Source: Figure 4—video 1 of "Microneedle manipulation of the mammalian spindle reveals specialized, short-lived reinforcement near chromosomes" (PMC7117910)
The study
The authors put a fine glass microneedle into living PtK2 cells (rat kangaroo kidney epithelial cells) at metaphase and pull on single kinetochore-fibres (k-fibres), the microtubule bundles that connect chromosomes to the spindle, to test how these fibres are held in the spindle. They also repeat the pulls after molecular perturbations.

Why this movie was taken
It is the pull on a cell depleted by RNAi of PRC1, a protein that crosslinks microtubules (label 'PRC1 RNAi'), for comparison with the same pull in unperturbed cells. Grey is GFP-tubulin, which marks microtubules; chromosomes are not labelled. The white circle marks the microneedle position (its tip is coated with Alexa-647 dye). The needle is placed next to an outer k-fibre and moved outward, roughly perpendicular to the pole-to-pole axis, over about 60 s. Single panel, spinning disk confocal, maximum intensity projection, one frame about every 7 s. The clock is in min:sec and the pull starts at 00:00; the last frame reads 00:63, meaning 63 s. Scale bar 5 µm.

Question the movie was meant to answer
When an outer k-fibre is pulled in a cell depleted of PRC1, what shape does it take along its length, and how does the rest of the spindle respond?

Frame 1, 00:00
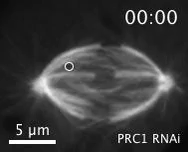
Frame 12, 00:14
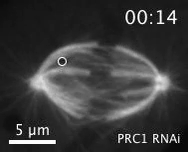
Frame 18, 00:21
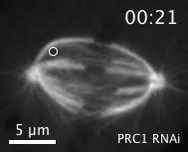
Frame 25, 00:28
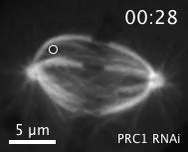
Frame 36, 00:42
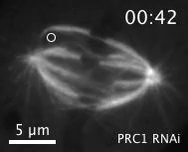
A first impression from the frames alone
Only the sister of the loaded k-fibre fails to rotate with the spindle, so it appears to swing at the far pole. Seen (rough measurement on the panels): the pole-to-pole axis tilts about 12°. The far half's inner k-fibre and its outer k-fibre on the unloaded side turn by roughly the same amount. The chord of the loaded fibre's sister keeps nearly its starting orientation (about 40° to the horizontal at 00:00 and at 00:63). It therefore closes toward the spindle axis by about 10°, much of this by 00:28, and its chord lengthens by about 10% as the arch straightens. Inference: tension crosses the loaded chromosome and pulls the sister fibre taut, and this fibre turns at its pole end or along its length. That would extend the loss of orientation from the needle side across the sister pair to the opposite pole. The notes report straightening and swivel of the tip-to-tip line, but not this contrast with neighbouring far-half fibres.

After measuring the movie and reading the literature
Pulled fibre's partner lags the turning spindle
In this one cell, when a chromosome fibre is pulled sideways the spindle tips over, but the partner fibre on the far side of the same chromosome keeps its direction and so closes towards the spindle's axis, an effect the source paper already measured.

What could not be tested comes first. The film is a projection of one PRC1-depleted cell with no pre-pull image, its far pole is saturated, and no other PRC1 RNAi film is supplied. Tension, pivot point and cause are therefore inferred. The one part of the mechanism that could be tested, straightening of the arch, was not supported: sagitta has no trend.

A needle pulls one outer kinetochore-fibre and the spindle tips. Does the partner fibre, on the other side of the same chromosome, tip with it? In ten true images the pole-pole axis turned 12.5° while the partner stayed at about 40°, closing by 11.9° towards the axis, half of it by 28 s; its chord grew 9%. The central inner and opposite outer fibres turned 8.6° and 10.0°, so the partner lagged them by 7.9° and 9.3°. Fits to all ten images agree, with scatter of 0.6-1.0°. So the contrast is real in 1 of 1 cell.

'Only the sister' is too strong. The inner fibre beside it turned about 5°, and the other two fell 2.5-4° behind the axis late in the pull. Part of the closing comes from redrawing the axis when the near pole is dragged, and a graded shear of the far half is not excluded.

In wild-type films the partner lagged the opposite outer fibre in 2 of 4 (11.8° and 9.0°). The 12 s pull is within error, and the Fig 1 film shows no lag, though its traces drift before the pull. In Fig3-video1 the lag behind an inner fibre is also within error (4.1°, SD 3.3).

The paper already reports the behaviour. It measures this angle in this condition, 4.5 ± 1.4° inward in PRC1 RNAi against 10.6 ± 1.2° in wild type, and 5.8 ± 0.9° in 12 s pulls. Its rotation-corrected strain maps draw the sister moving in while neighbours move little, and its model shows strong sister and weak neighbour coupling. Laser cutting had shown sister fibres and bridging fibre moving as one object. What I did not find plotted is neighbour angles in 60 s or PRC1 RNAi pulls.

My reading: coupling through chromosome and bridge holds the partner along the line of pull while the axis moves (about 65% as the main cause). This cell lies near the wild-type mean, so it should not be used to claim a stronger, or PRC1-independent, effect. It is a correct observation of a published effect, with one small unplotted detail.

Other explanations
1. Moving reference line: the axis is redrawn because the near pole is dragged, so every far fibre under-rotates. For: neighbours lag 2.5-4°. Against: cannot give the extra 8-9° in the sister. Whole cause about 10%; part cause about 60%.
2. Spindle roll or focus change in a maximum projection. For: inner fibres appear between 00:00 and 00:07; no z-data. Against: sister continuous, drift steady (residual SD 0.6-1.0°), and the opposite outer fibre stays within 3.6° of its starting angle to the axis. About 10%; not excluded.
3. Graded shear of the far half, strongest on the loaded side, without a sister-specific link. For: the adjacent inner fibre turns only about 5°, between sister and the rest; in Fig3-video1 the inner fibre is also intermediate (6.3° versus 2.2° sister and 14.0° opposite outer). Against: two wild-type strain maps show far-half neighbours moving little. About 15% as main cause, more as contributor.
4. For the +9% chord: fibre growth, pole-centre error (about 0.2 µm) or straightening cannot be separated; sagitta gives no support to straightening. Open.

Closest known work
Nearest: PMC7117910 (source, opened): same sister-to-axis angle in WT and PRC1 RNAi, and the neighbour contrast drawn for WT 12 s pulls. Left as new: only neighbour angles in one PRC1 RNAi 60 s pull, including the intermediate lag of the adjacent fibre.
PMC4728446 (opened): after cutting an outer k-fibre, sisters, kinetochores and bridging fibre move as one object and straighten; PRC1 siRNA reduces the tilt. Same coupling, laser cut instead of a pull.
PMC9642996 (opened): models anchorage of the pulled fibre; the passages found do not measure the far-half sister.
PMC13081819 (abstract only): needle pulls on anaphase midzone bundles; force passes along the long axis and the spindle shortens.

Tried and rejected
Centroid pole tracking was biased by bright near-pole fibres; replaced by smoothed peaks checked by eye, with the 42 s near pole set by eye. Automatic tip tracing hopped between crowded inner fibres and on some opposite-outer tips; replaced by fixed-radius ridges with pole jitter. Straightening tested by sagitta and not supported. Two-frame noise tested with all ten images and rejected. Pre-pull baselines tested in 3 WT films: small in two; in Fig1-video1 drift of +4° and a -7.5° trace shift make that film unreliable in either direction. Jitter errors cover pole position only, not fibre identity.

